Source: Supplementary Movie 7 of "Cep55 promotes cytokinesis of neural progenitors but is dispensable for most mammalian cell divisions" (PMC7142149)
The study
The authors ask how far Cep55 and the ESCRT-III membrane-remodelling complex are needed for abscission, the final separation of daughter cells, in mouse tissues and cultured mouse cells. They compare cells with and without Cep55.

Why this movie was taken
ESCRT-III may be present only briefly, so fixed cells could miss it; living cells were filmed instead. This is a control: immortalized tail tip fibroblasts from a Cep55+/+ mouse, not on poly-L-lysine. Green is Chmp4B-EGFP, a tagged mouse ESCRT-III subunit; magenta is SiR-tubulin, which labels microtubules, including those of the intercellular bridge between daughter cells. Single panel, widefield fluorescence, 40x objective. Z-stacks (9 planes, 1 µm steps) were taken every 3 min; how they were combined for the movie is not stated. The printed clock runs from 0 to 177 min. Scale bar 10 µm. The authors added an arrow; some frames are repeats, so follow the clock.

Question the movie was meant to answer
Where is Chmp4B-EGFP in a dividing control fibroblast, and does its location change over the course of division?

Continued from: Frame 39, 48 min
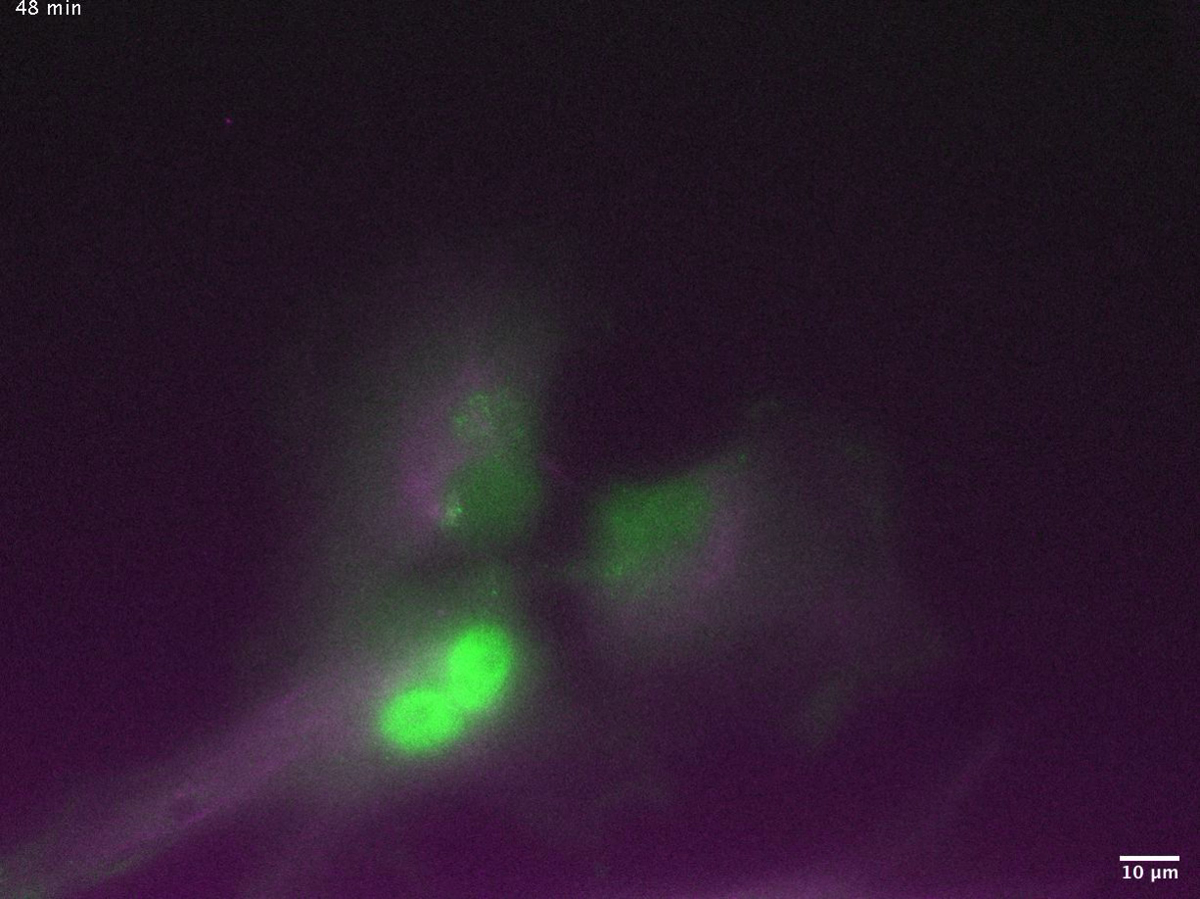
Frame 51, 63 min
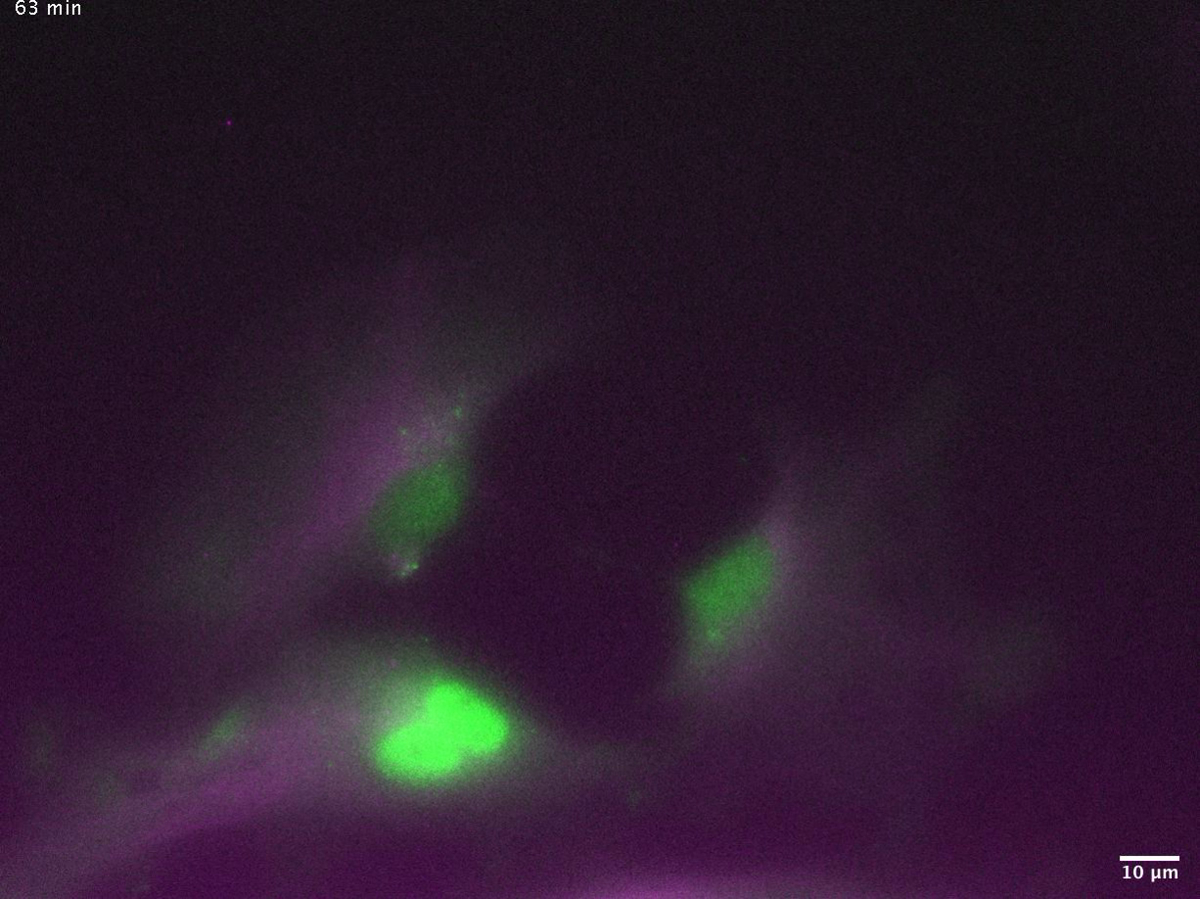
The daughters are crawling apart and drawing their intercellular bridge into a long, thin thread. Their nuclei move from about 27 to 54 µm apart, gaining about 5 µm per 3 min from about 51 min, as each cell polarizes outward with its tubulin array mainly on the side away from its sister. The short SiR-tubulin streak beside the near daughter persists through 54 min, and by 57 min a faint line spans most of the gap to the far daughter. It is weaker afterward, and stretching, microtubule loss or defocus could explain that, so the fading does not establish abscission.

A faint Chmp4B-EGFP streak appears along the far half of the thread at 60–63 min, about 20 µm from the far nucleus. It lies away from the tubulin streak, so it probably marks cytoplasm held in a slight swelling rather than ESCRT-III assembly, and the tubulin streak itself has no focus about 54 min after furrowing began. A separate Chmp4B-containing strand from the far daughter toward the neighbour contact at 48–51 min is lost by 57 min, suggesting a retracted cytoplasmic extension. The near daughter's puncta near its tubulin array travel with its nucleus, but the compact tubulin-and-Chmp4B body falls behind to the cell's trailing edge by 63 min.

The neighbour's Chmp4B-rich bodies rotate and overlap inside one cell, supporting binucleation.

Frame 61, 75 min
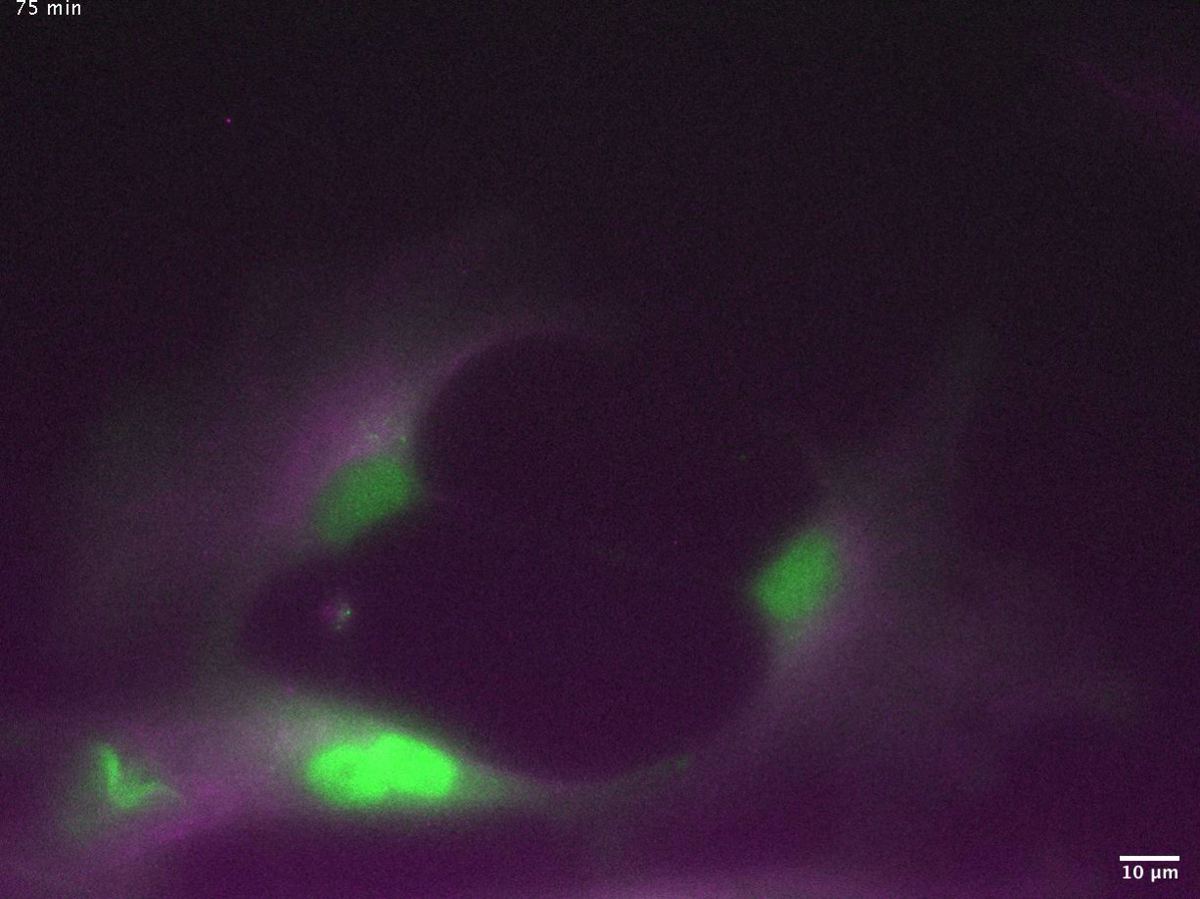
The daughters keep migrating apart and probably remain linked by a very thin thread. Their nuclei move from about 53 to 73 µm apart, with both cells retreating. By 75 min the near daughter forms a small point facing its sister, and a short SiR-tubulin streak leaves that point toward the gap, as expected if the bridge's microtubules stay near this daughter. A Chmp4B-containing swelling persists on the thread about 30 µm from the far nucleus, without a matching tubulin signal. It is therefore more likely cytoplasm trapped along the stretched bridge than a midbody, and it does not show ESCRT-III recruitment.

The body carrying SiR-tubulin and Chmp4B puncta separates from the near daughter's trailing edge and lies in the gap by 75 min. It sits off the thread's axis and a similar structure lay at the neighbour contact before the daughters respread, so it is more likely an older midbody remnant or a cytoplasmic fragment than this division's midbody. The other puncta stay with the near daughter's nucleus.

The trailing margins become concave arcs, consistent with contractile edges stretched between adhesions. The neighbour's distal end bunches into a Chmp4B-bright fold, probably by local retraction.

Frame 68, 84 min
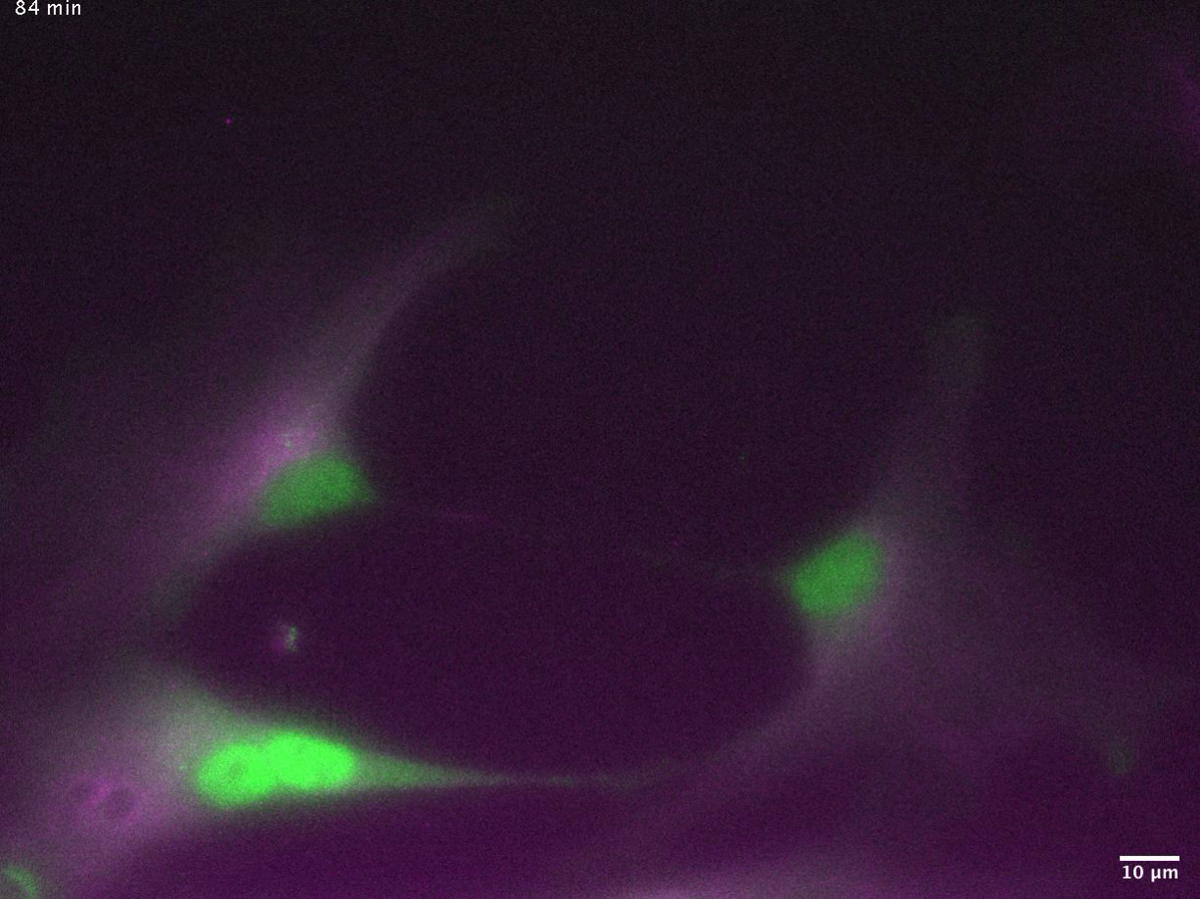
The daughters keep crawling apart, but a microtubule-containing thread probably still joins them. Their nuclei move steadily from about 73 to 88 µm apart, and by 84 min each tapers to a point facing its sister. An SiR-tubulin segment about 8 µm long near the near daughter lines up with a faint Chmp4B-containing strand that can be followed most of the way to the far one at 81 min. This strengthens the case for a stretched, surviving bridge. Chmp4B-EGFP forms no compact focus on the tubulin segment about 75 min after furrowing began; its signal on the far half is a broad swelling, more like trapped cytoplasm than ESCRT-III assembly.

The small punctate body moves about 10 µm in roughly the near daughter's direction, suggesting an unseen tether, and remains off the bridge axis.

The neighbour also migrates, drawing out a long tail toward the far daughter. Its bright fold fades at 78 min and reappears farther outward by 81 min, so it is better read as an active leading ruffle than local retraction. Round tubulin-poor areas left behind at 84 min could be macropinosomes.

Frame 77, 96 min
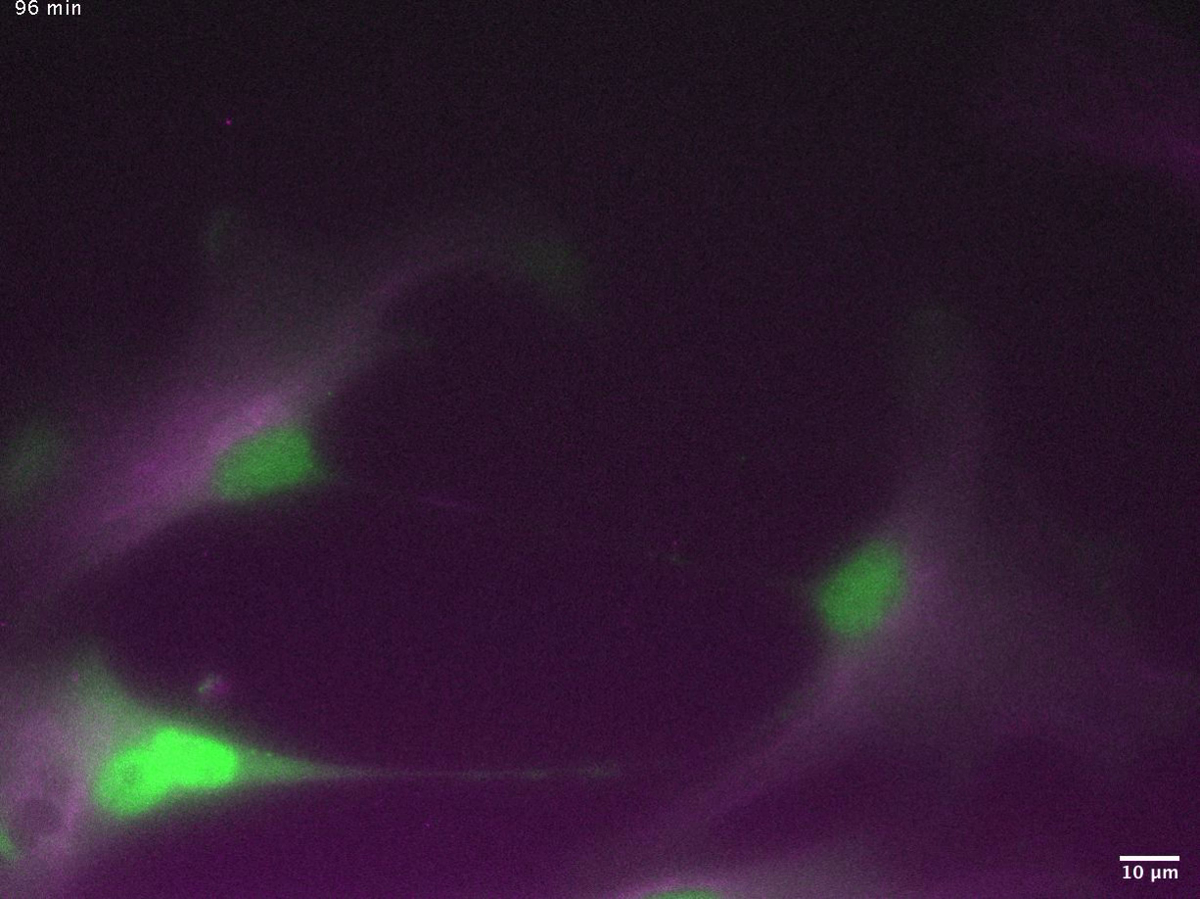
The daughters are still pulling apart, their nuclei going from about 88 to 101 µm, and the thread between them still holds a Chmp4B-containing swelling. At 96 min this swelling looks more compact, roughly two-thirds of the way to the far daughter, about 87 min after furrowing began. It has kept a nearly constant distance of about 32 µm from the far nucleus, and carries little SiR-tubulin, so it is probably cytoplasm trapped in the stretched bridge rather than a midbody collecting ESCRT-III. The tubulin segment nearer the other daughter, the better midbody candidate, still has no Chmp4B focus.

The tubulin segment shifts only 2–3 µm toward the retreating near daughter while that nucleus moves about 9 µm, as expected of a point on a stretching thread. The near daughter also spreads broad lamellae with Chmp4B-containing, probably ruffled tips.

The punctate body moves about 15 µm with and toward the neighbour, so its earlier suggested tether to the near daughter now looks unlikely. The neighbour crawls about 18 µm, leaving a thinner, anchored tail.

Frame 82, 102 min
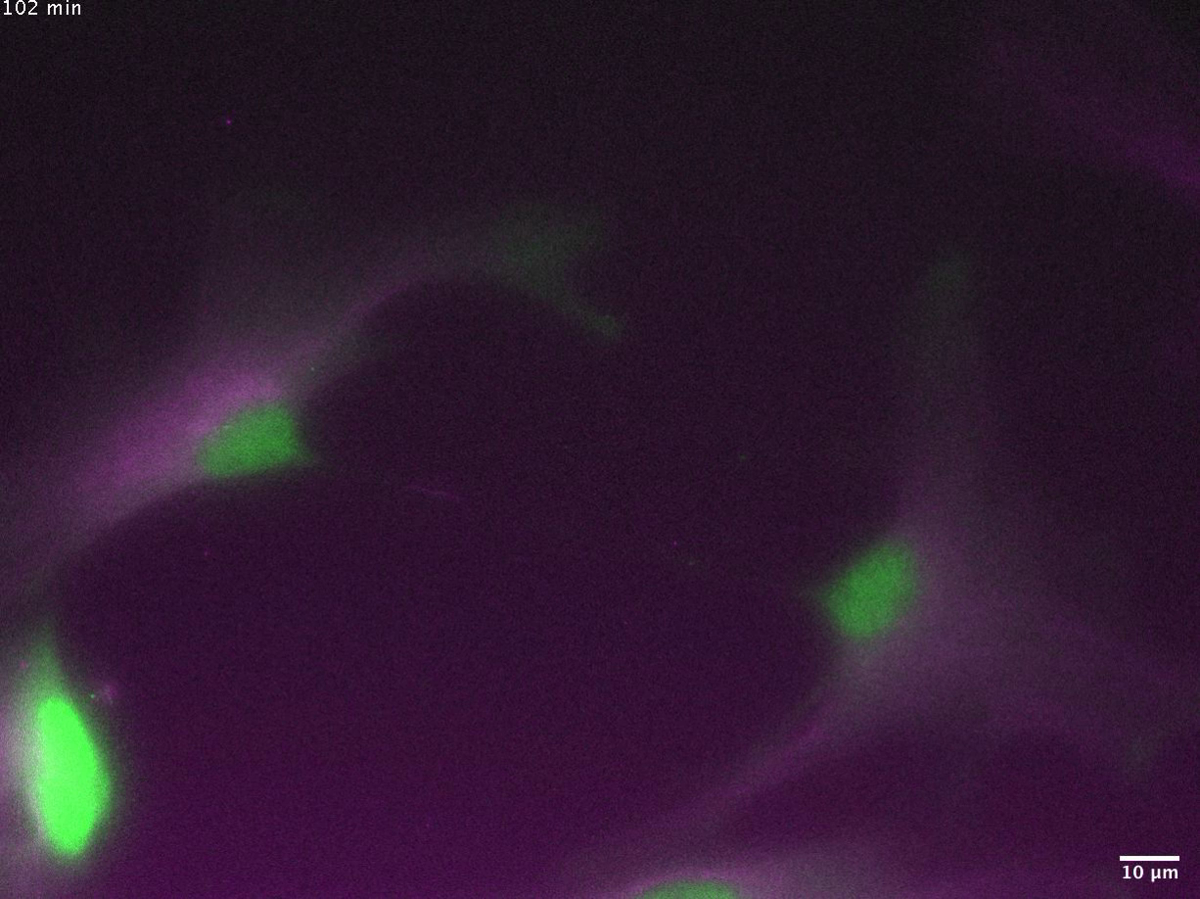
The neighbour has released its rear: its long anchored tail is gone by 99 min, and its nuclear region jumps about 14 µm away within that 3 min step, then only about 3 µm more. Such a burst fits adhesion failure followed by elastic and actomyosin recoil, common in migrating fibroblasts. The cell bunches up, so its brighter Chmp4B-EGFP is probably greater thickness. The punctate body follows it, suggesting attachment to the neighbour.

The daughters separate more slowly, their nuclei going from about 101 to 106 µm apart while both extend lamellae. The tubulin segment persists and follows the near daughter by 2–3 µm, so the stretched bridge probably survives.

The Chmp4B-containing swelling remains on the far half of the thread at 99 and 102 min, edging about 3 µm toward the far daughter. The two marks therefore move apart with the cells, as points on one intact, lengthening thread should. The tubulin segment shows no distinct Chmp4B focus through 102 min, so neither ESCRT-III recruitment nor abscission is established.

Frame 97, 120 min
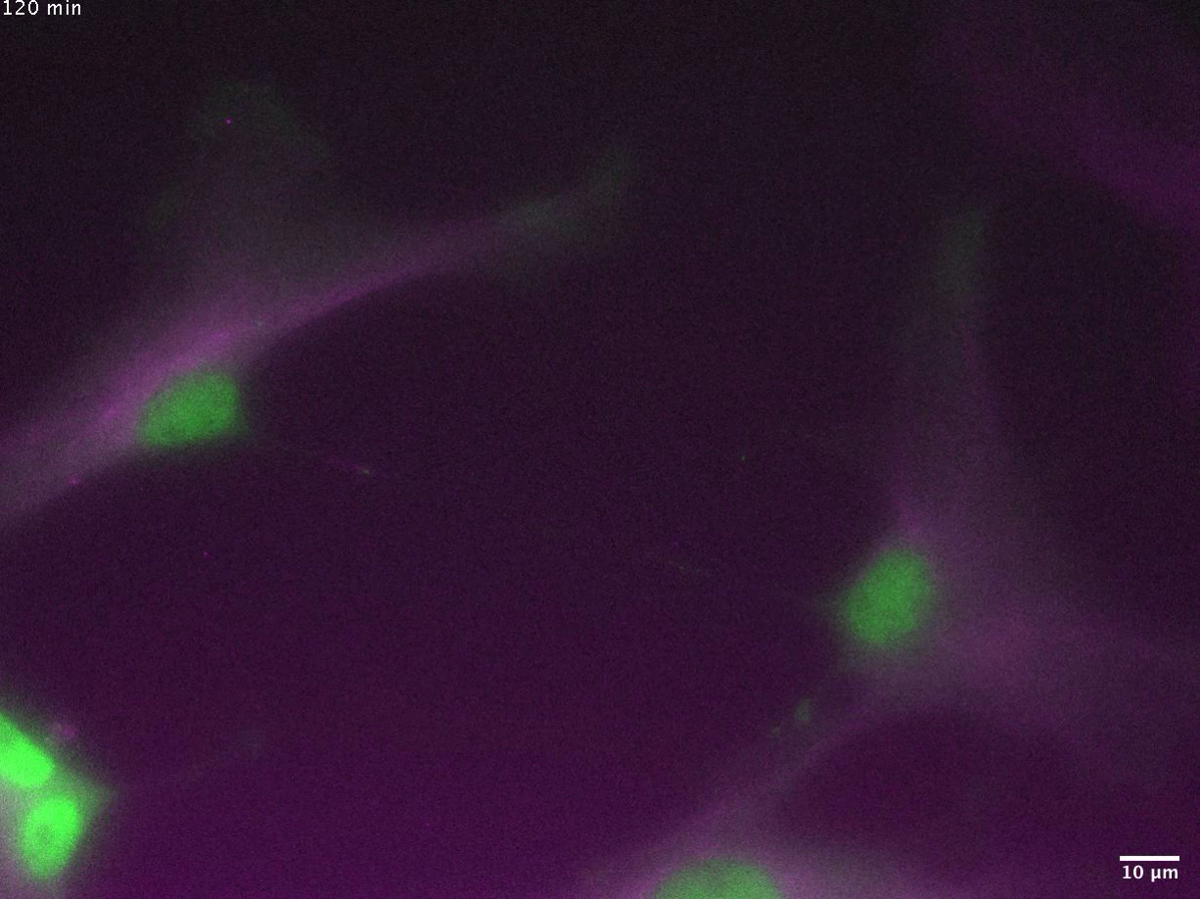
The daughters' bridge now carries a compact Chmp4B-EGFP focus directly on its SiR-tubulin segment, the best evidence so far for ESCRT-III recruitment. It is absent at 102 min, distinct at 105 min, about 96 min after furrowing began, and brightens to 120 min while following the moving segment. The abrupt onset probably reflects Chmp4B gathering at or beside the midbody. The broader Chmp4B swelling nearer the far daughter has little tubulin, so it is probably not the midbody.

The nuclei move from about 107 to 120 µm apart, mostly because the near daughter advances. The focus moves about 7 µm toward that daughter between 114 and 120 min, while its nucleus moves only about 3 µm. The far-half swelling shifts about 4 µm the same way, so the far arm was probably still attached and being dragged along; uneven stretching or adhesion changes could explain the rest.

The neighbour's two nuclei now separate clearly in one cell body, strengthening the binucleate reading.

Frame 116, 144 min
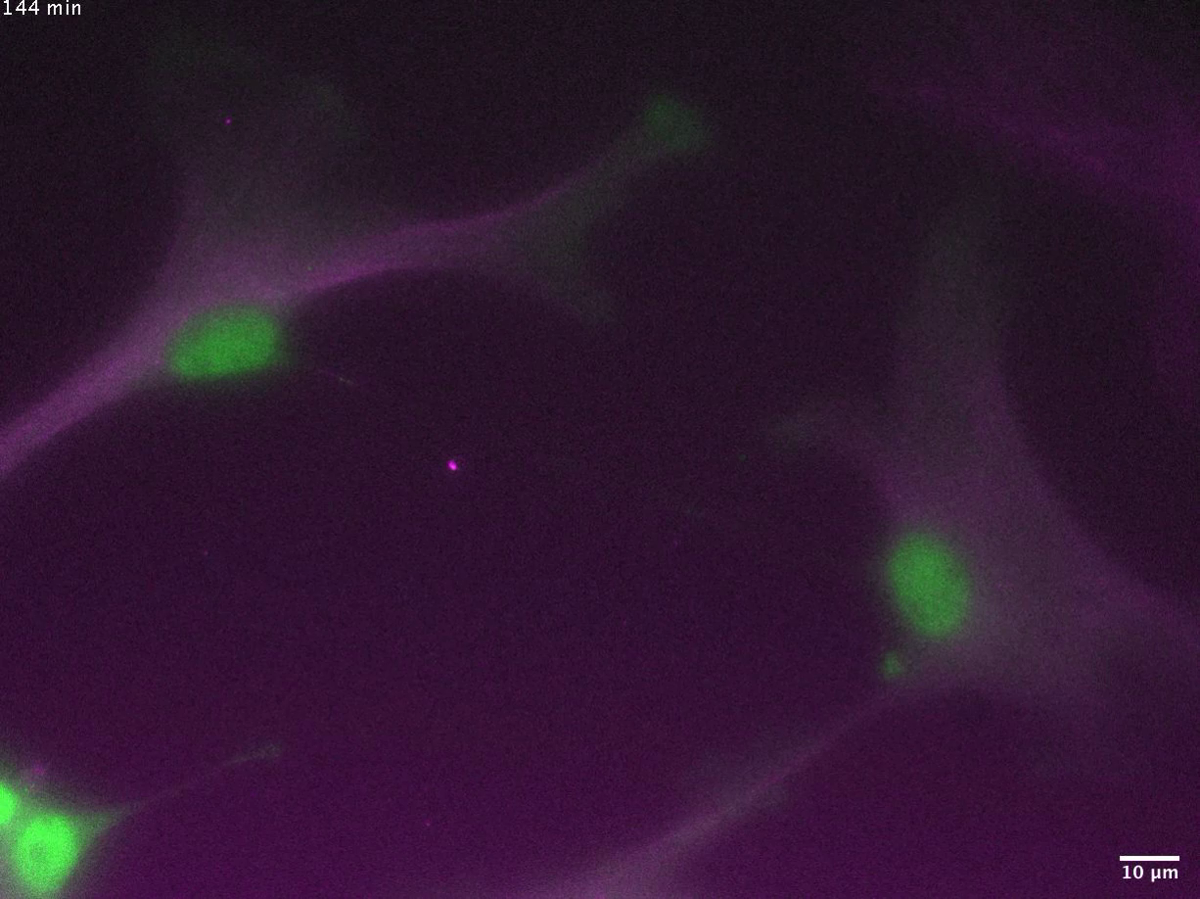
The near daughter is drawing the midbody along with it on a bridge that still looks intact. The Chmp4B-EGFP focus stays on the SiR-tubulin segment, though faint at 132 min, so ESCRT-III has probably been present for about 40 min. Its distance from the near nucleus shrinks steadily from about 31 to 21 µm, while the nuclei only creep from about 120 to 124 µm apart.

The far arm must therefore lengthen by about 13 µm, and it does so along its whole length. The Chmp4B-containing swelling on it stays visible through 144 min, moves from about 56 to 62 µm from the focus and from about 35 to 42 µm from the far nucleus. Focus and swelling also swing sideways together, as marks on one thread would. The far daughter loses its small point facing its sister by 141 min, but with the swelling still in line this does not show a cut. Separation has slowed sharply compared with the preceding interval, so the bridge or the cells' own adhesions may be limiting it.

The far daughter extends a new process toward the gap, and a Chmp4B-rich clump follows its rear, off the bridge axis, probably as trailing cytoplasm or an aggregate.

